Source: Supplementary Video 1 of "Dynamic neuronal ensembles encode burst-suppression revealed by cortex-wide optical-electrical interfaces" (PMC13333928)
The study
The authors build a glass window carrying a 32-channel surface electrode (ECoG) array, which replaces the skull over the mouse dorsal cortex, so that electrical activity and cell fluorescence can be recorded together. They use it to study cortical activity under isoflurane anaesthesia.

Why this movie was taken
It is part of the technical testing of the array, before the anaesthesia experiments. Living mouse cortex is imaged by two-photon synthetic aperture microscopy. Left panel, "Opaque": conventional gold electrode. Right panel, "Transparent": the authors' electrode (indium tin oxide coated with PEDOT:PSS). The first part is labelled Cx3Cr1-GFP (green: microglia) with a printed depth, starting at 0 µm. The last part is labelled Rasgrf2-2A-dCre/Ai148D at 200 µm depth (green: GCaMP6f, a calcium indicator, in layer 2/3 pyramidal neurons), with a running clock and sped up 10×. The purple patch in the early left panel is not explained. Scale bars 200 µm.

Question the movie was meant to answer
How does the type of electrode affect the fluorescence seen beneath and around it, at different depths and for the two labels?

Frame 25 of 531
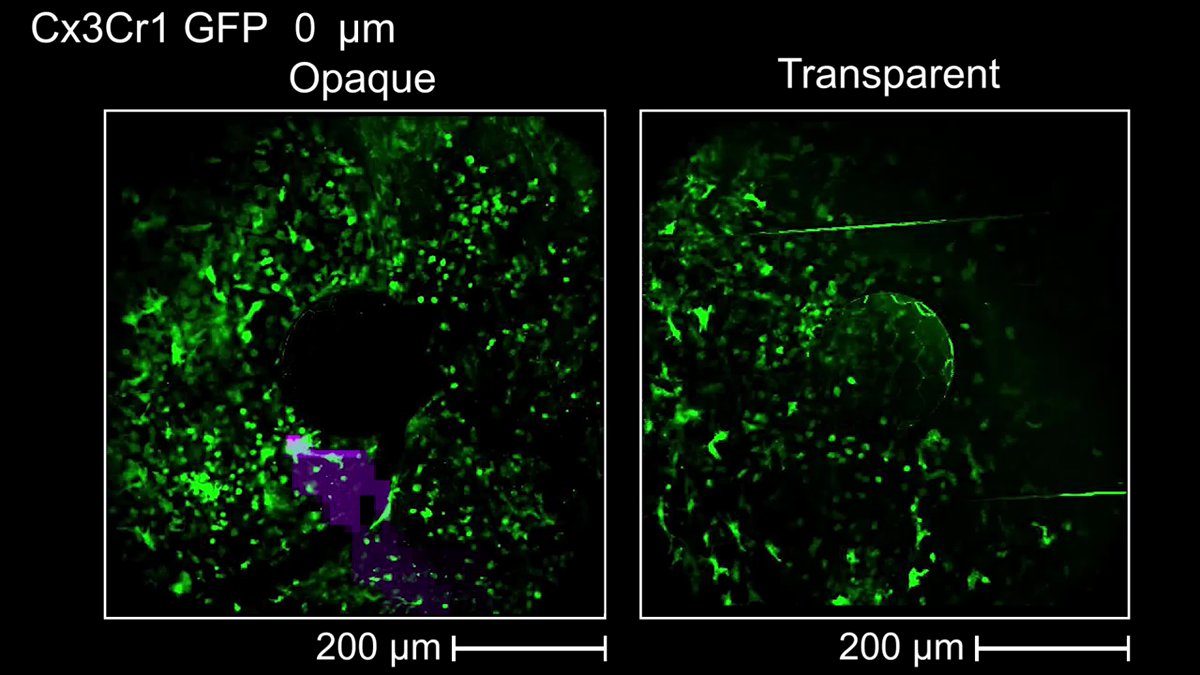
The mouse cortex here lies under a glass window, with its immune cells reporting through GFP driven by the Cx3cr1 locus. Deeper in healthy cortex, that label marks microglia, the resident macrophages whose fine branches continually survey neurons, synapses and vessels. At the brain surface it also marks meningeal and perivascular macrophages and some blood-derived monocytes.

At 0 µm the labelled cells are mostly small and round or stout and elongated, with few of the radiating branches expected of surveying microglia. Many are therefore probably meningeal macrophages or monocytes. Some may be reacting to the window surgery, but one frame without an unoperated control cannot show that.

Under the opaque gold contact, cells disappear within a round shadow although they crowd its edge, as expected if metal blocks excitation and emission; it is not evidence that tissue there is empty. Beneath the transparent contact, faint cell-like signals persist at this depth, while the sharp rim, jagged lines and long straight streaks probably come from the device rather than from cells. Cells thin out on one side of this field, perhaps because the curved surface leaves the focal plane.

Deeper imaging will test whether microglia, then calcium activity in layer 2/3 pyramidal neurons, remain readable beneath each electrode.

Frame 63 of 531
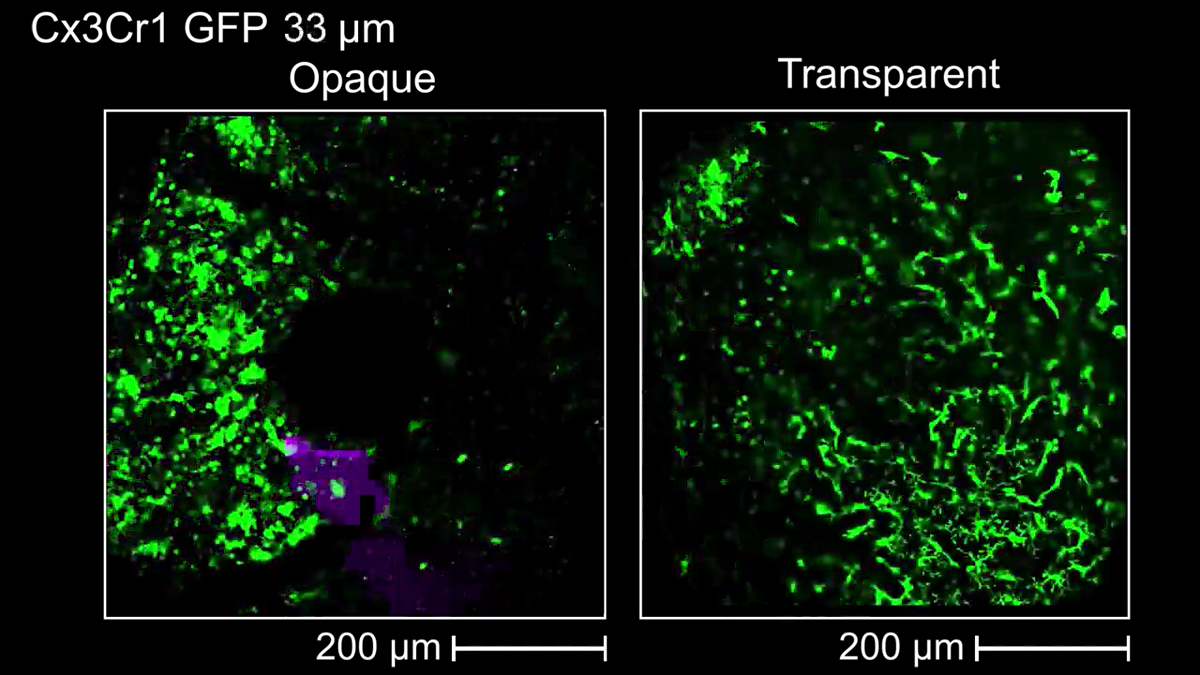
The changing picture reflects descent through 33 µm of tissue, not cells migrating or changing shape. Under the transparent array, scattered compact cells give way to curved, elongated ones, probably macrophages along the pia and its vessels. From about 28 µm, one corner begins to show fine branching processes that form a mesh by 33 µm. These look like ramified microglia at the top of layer 1, so the plane has probably entered brain there while still crossing meninges elsewhere. The side that was dark at 0 µm has filled with cells, supporting a tilted or curved surface; the contact's rim fades within about 10 µm, consistent with device signal.

Beside the gold contact, rounded cells merge into dense clumps on one side, perhaps thickened or inflamed meninges, while the other side goes nearly dark, for unclear reasons. The gold still casts its round shadow; the transparent contact casts no comparable one. Different tissue sites alone could explain the differing cell shapes.

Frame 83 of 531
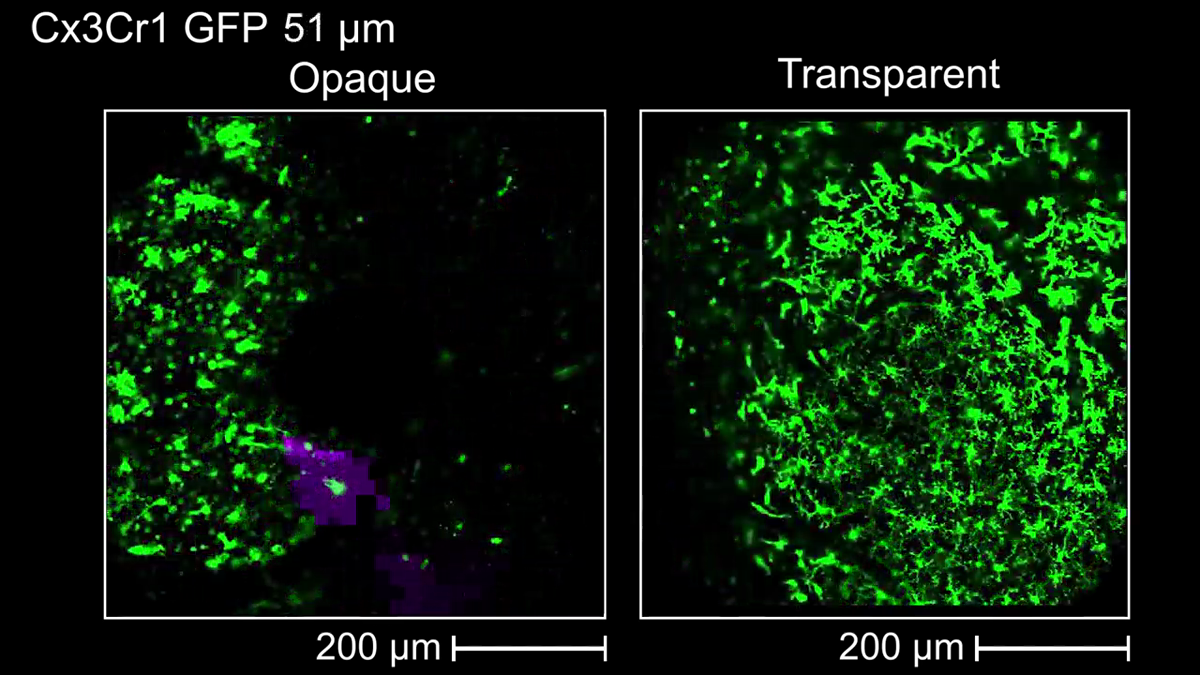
Under the transparent array, the plane has now entered layer 1 across most of the field, where ramified microglia divide the tissue among themselves. The fine mesh spreads from one corner through the centre between 33 and 51 µm, resolving into small cell bodies with radiating processes, fairly evenly spaced, as surveying microglia are known to tile cortex. Thicker, elongated cells shift outward to a surrounding band, as expected when a plane descends through a domed surface: centre in brain, margins still near the pia. Some of these stout cells pass into branched shapes with depth, so my earlier label of macrophages may be too narrow; superficial microglia, possibly reacting to surgery, are plausible. A dark, curving gap lined by bright cells is probably an unlabelled surface vessel.

Around the gold contact, cells stay rounded or clumped and become sparser, with no clear ramified microglia by 51 µm. Thicker meninges, inflammation or a different depth zero could explain this. The shadow persists.

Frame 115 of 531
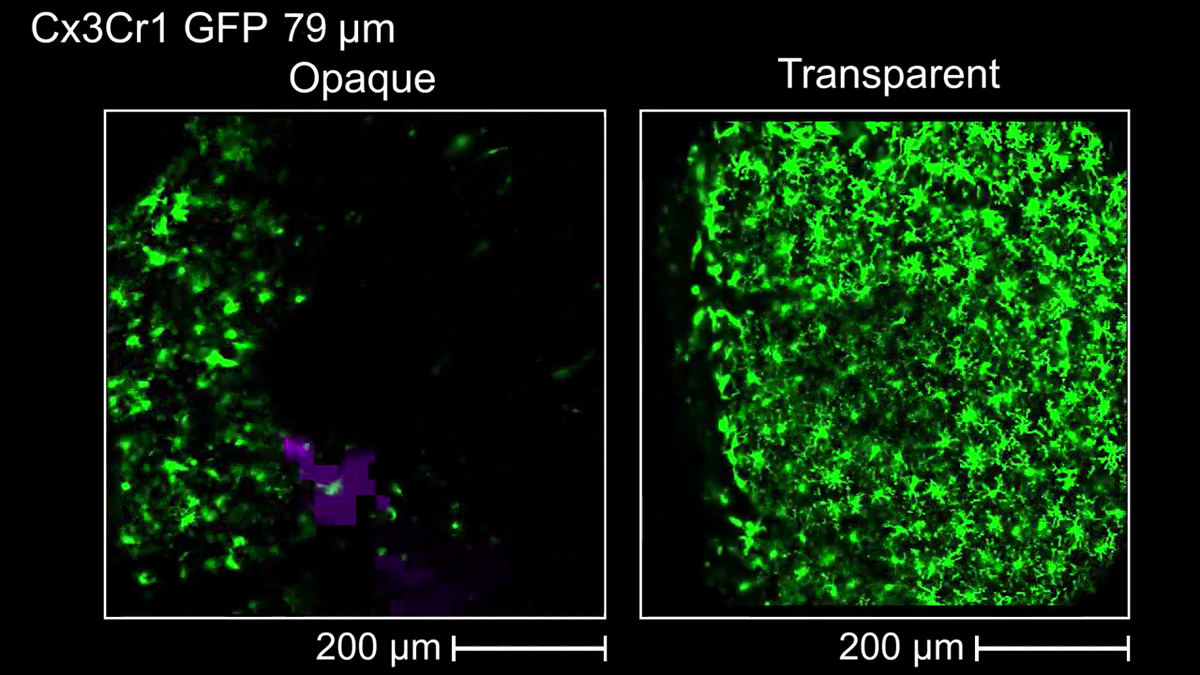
Microglia now form a near-continuous network beneath the transparent array, as the plane sinks from 51 to 79 µm through layer 1. Stellate cells with radiating branches replace stout ones across most of the field. The dark curving gap narrows and fills with microglia by 75–79 µm, as expected if a surface vessel lies above and the plane has passed beneath it. Stout, unbranched cells persist mainly in a row along one margin, probably macrophages following the pia or a large vessel.

Microglia directly below the contact look finer, and their region is about a third dimmer than the ring of tissue around it, a ratio that stays the same from 51 to 79 µm. I took the centre simply as deeper brain, but the dim patch coincides with the outline the contact showed at 0 µm, so partial light loss through the contact is now the likelier cause. Dimmer or deeper cells at that site remain possible. Their branches stay resolvable.

Beside the gold contact, cells grow sparser and blurrier, a few with stubby projections but no clear ramified network. The shadow persists at 79 µm, so the metal still hides whatever cells lie below. The dark far side, with only a few slender cells, remains unexplained.

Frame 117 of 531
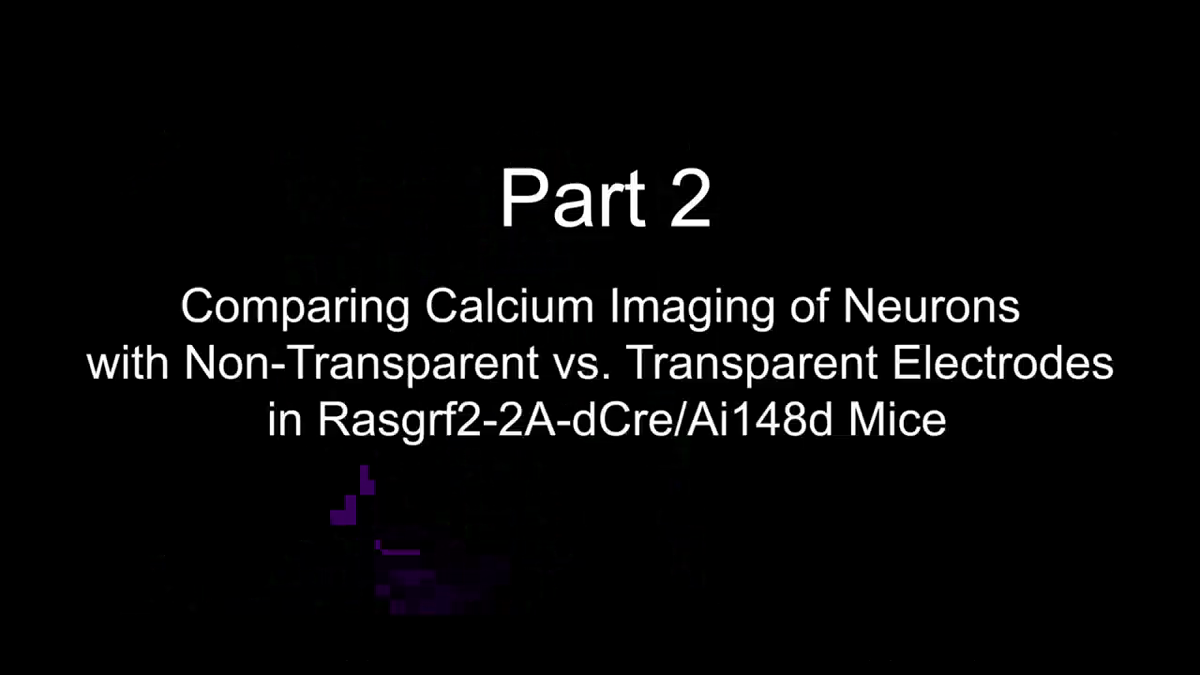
The microglial descent ends at 80 µm with no visible change from 79 µm: microglia still form their branched network beneath the transparent array, while the gold contact still hides the tissue under it. Part 1 stops well short of layer 2/3, so it says nothing about microglia at the depth where neurons will be imaged.

The movie now switches to another mouse line and to a signal that reports physiology rather than cell shape. In Rasgrf2-2A-dCre/Ai148D mice, the destabilised Cre, normally stabilised with trimethoprim, directs GCaMP6f to layer 2/3 pyramidal neurons. Spiking opens voltage-gated calcium channels, and calcium binding brightens the indicator within tens of milliseconds, with decay over hundreds. No neuron is visible yet.

The unexplained patch beside the gold contact lingers, in fragments, over the title card, so it is probably a video-encoding leftover and should not be read as labelled tissue.

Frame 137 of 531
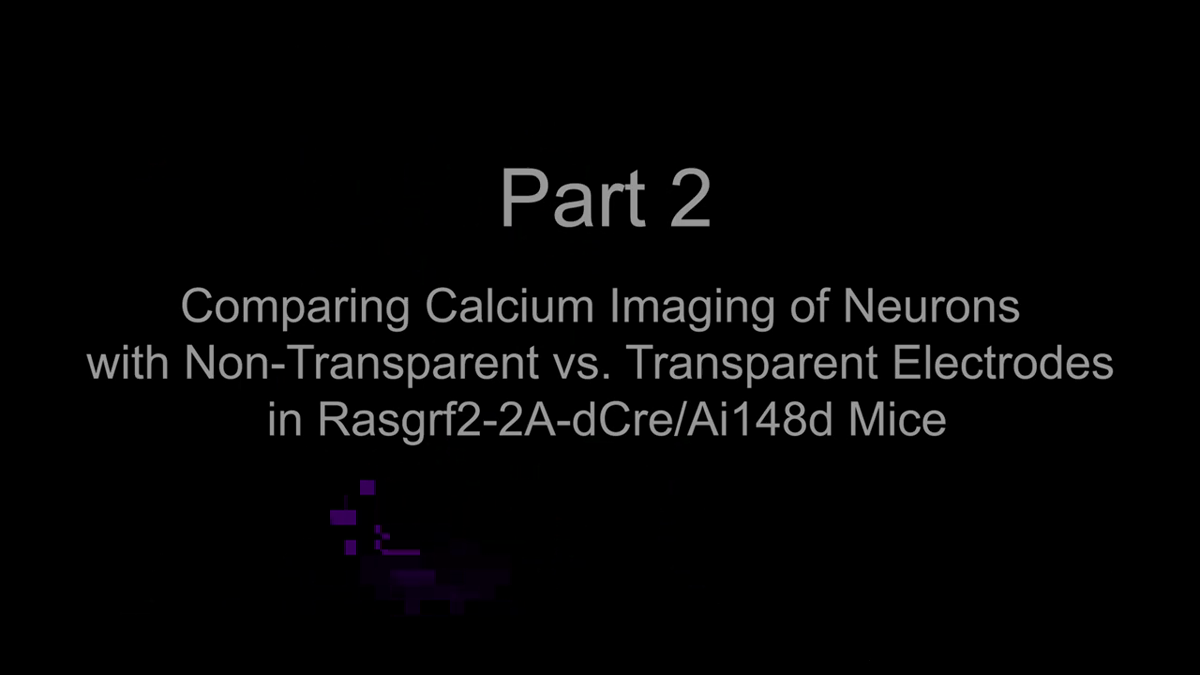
The layer 2/3 neurons have not appeared yet: only the title card is shown, now fading, so this interval carries no information about calcium or cells. The unexplained patch stays as blocky fragments while the text dims around it, which strengthens the reading that it is a video leftover and not tissue.

Two points will matter once the neurons appear. Synthetic aperture microscopy builds its image from needle-like beams sent in at several angles [PMC13104116]. At 200 µm those beams reach one neuron through spread-out points of the surface, so gold should cast a softer-edged shadow than it did near the surface; neurons near its margin may look dim without being silent. Playback at 10× will also squeeze a GCaMP6f transient lasting several hundred milliseconds into tens of milliseconds of screen time, so brief flashes, rather than steady brightness, will be the better sign of spiking.

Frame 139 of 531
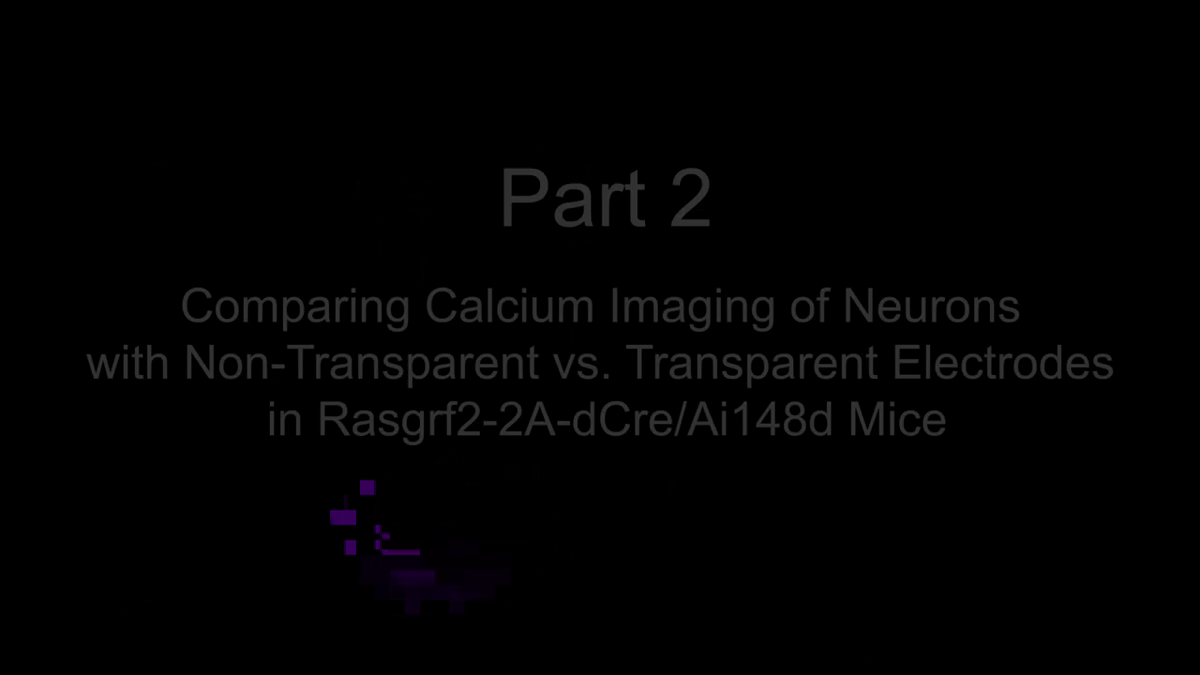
No layer 2/3 neuron is visible yet. The title card has almost faded out and no tissue has replaced it, so this interval says nothing about calcium, spiking or either electrode. The blocky patch keeps its place and brightness while the text fades, which again fits a video leftover rather than labelled tissue.

One caution applies before the neurons appear. GCaMP6f is dim at resting calcium, so pyramidal cells that fire rarely, as many layer 2/3 cells are known to do, can be nearly invisible even under clear glass. A dark area near either contact could therefore mean blocked light, quiet cells or a vessel. Cells that flash beneath a contact would show that light gets through it, whereas a dark area that stays fixed and matches the contact's outline would favour blocking.

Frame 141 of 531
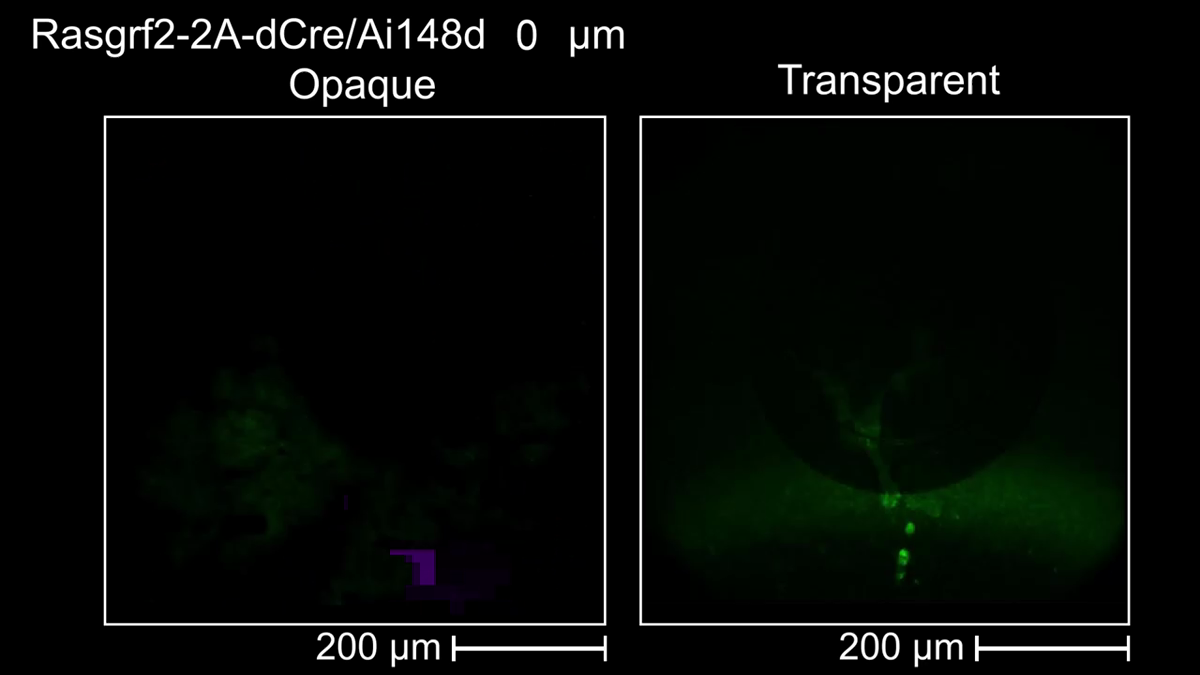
The neuronal recording opens at the brain surface, where no cell bodies of layer 2/3 pyramidal neurons are expected and none is clearly visible. I anticipated 200 µm straight away, but the printed depth is 0 µm, so a second descent probably comes first.

Beside the gold contact, blurred patches cut by dark, vessel-like gaps are probably layer 1 neuropil, where GCaMP6f sits in the neurons' fine apical dendrites and axons. Beside the transparent contact, a smooth, featureless band ends sharply at the contact's disc; it probably comes from the device, so the disc's darkness against it does not show light loss. The two depth zeros may therefore sit at different heights above the brain.

Near the transparent contact, a Y-shaped structure continues across the disc's rim into a row of bright spots. It probably follows a pial vessel, with autofluorescent perivascular cells as the spots, since pyramidal somata would not line up this way here. Its visibility within the disc suggests that light passes. One still frame cannot reveal calcium transients.

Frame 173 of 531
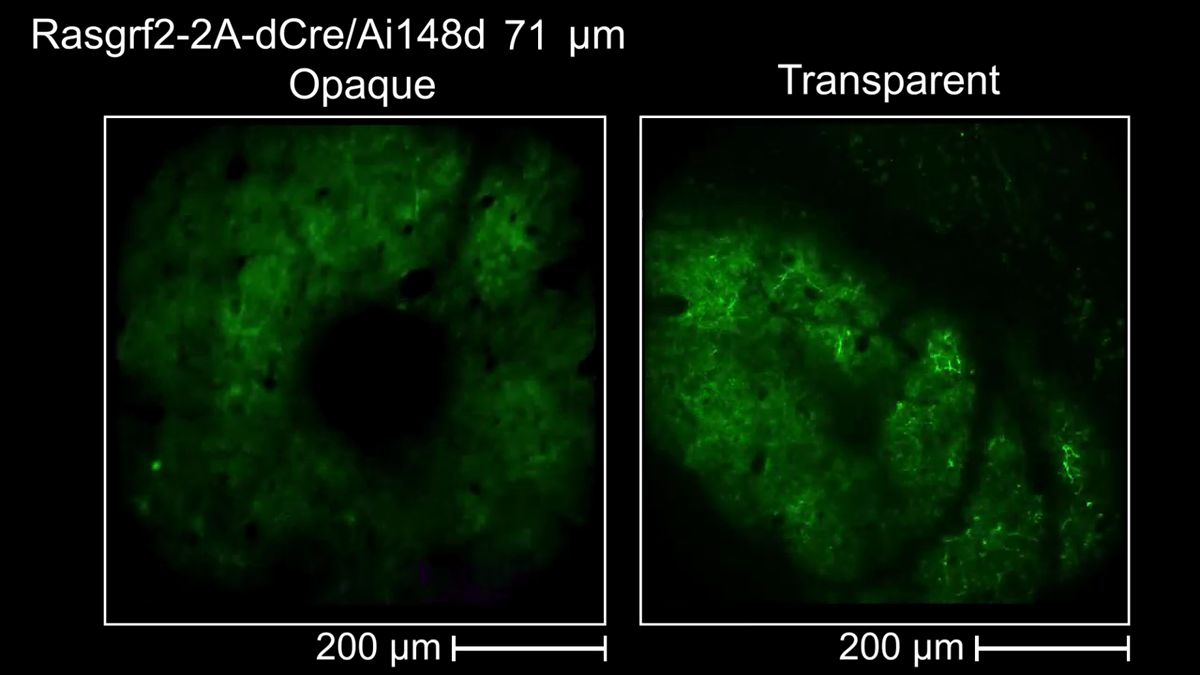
The plane descends from meninges into layer 1, where the apical tufts of layer 2/3 pyramidal neurons make up much of the GCaMP6f-labelled neuropil. Beside the gold contact, neuropil spreads from scattered patches to surround a round shadow by about 30 µm, with a slightly softer edge by 71 µm. Under the transparent array, only scattered spots and very faint patches precede a glow that becomes clear between about 40 and 50 µm; fine branching dendrites stand out by 58 µm, some within the contact's former outline. The transparent site's depth zero therefore probably sits higher above the brain.

The smooth band sweeps from one side of the field to the other and leaves by about 41 µm, revealing a disc roughly 390 µm across with an inner ring roughly 260 µm across. That sweep fits a device surface tilted against the focal plane. The Y-shaped structure breaks up and is gone by about 25 µm, supporting a meningeal origin.

Dark curved gaps are probably vessels, and the still-dark side probably remains above the pia. Bright dendrites may hold more calcium or more indicator; changing depth prevents a choice.

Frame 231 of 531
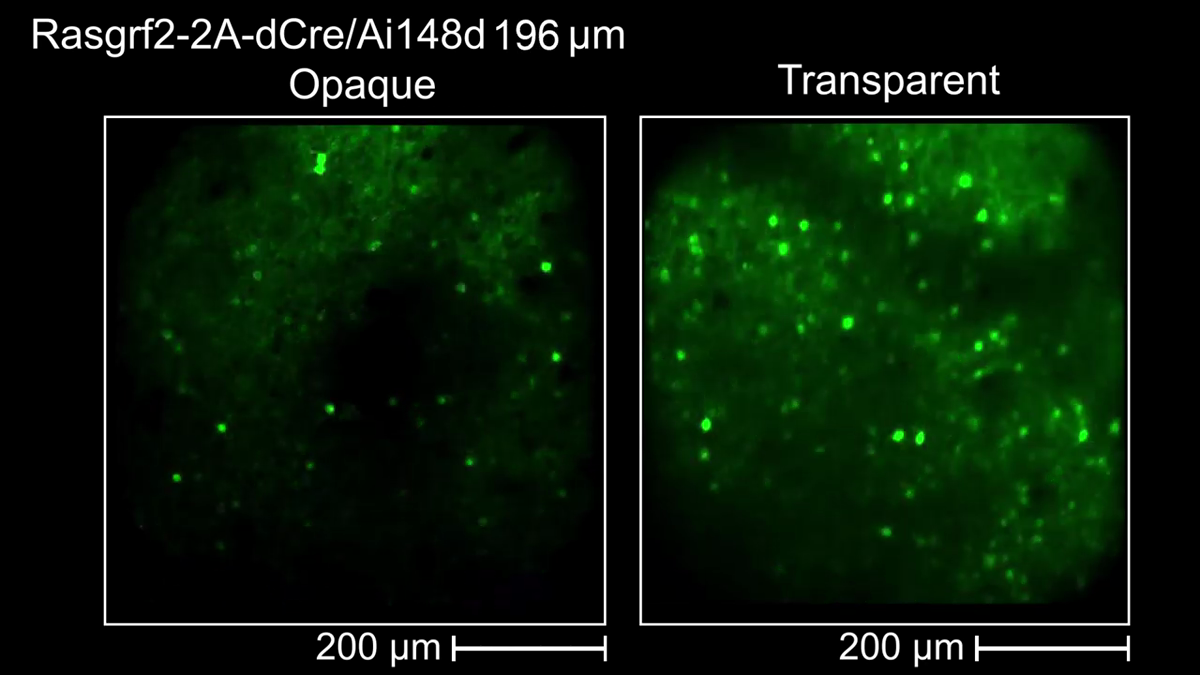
The plane passes from the apical tufts of layer 1 into layer 2/3, where the pyramidal neurons' cell bodies lie. Beside the gold contact, the first group of somata appears by about 85 µm and they are numerous by 110 µm. Under the transparent array, most appear between 134 and 154 µm, then across the field by 196 µm, including where the contact lay. This lag supports the tilt and different depth zeros; the once-dark side lights up by 92 µm, so it was indeed above the pia. Some somata carry thick processes, probably dendrites, and a few show dark centres, as expected when GCaMP6f stays out of the nucleus.

The dark diagonal band outlasts the surface and blurs with depth, suggesting a large pial vessel whose blood shades the neurons below. Gold's shadow also softens: its edge widens from about 30 µm at 70 µm depth to about 60 µm by 155 µm, and a few somata lie inside its former outline by 196 µm, as light reaches around the metal. Fewer, dimmer neurons there could reflect light loss, greater true depth or low calcium; spiking cannot be judged while depth changes.

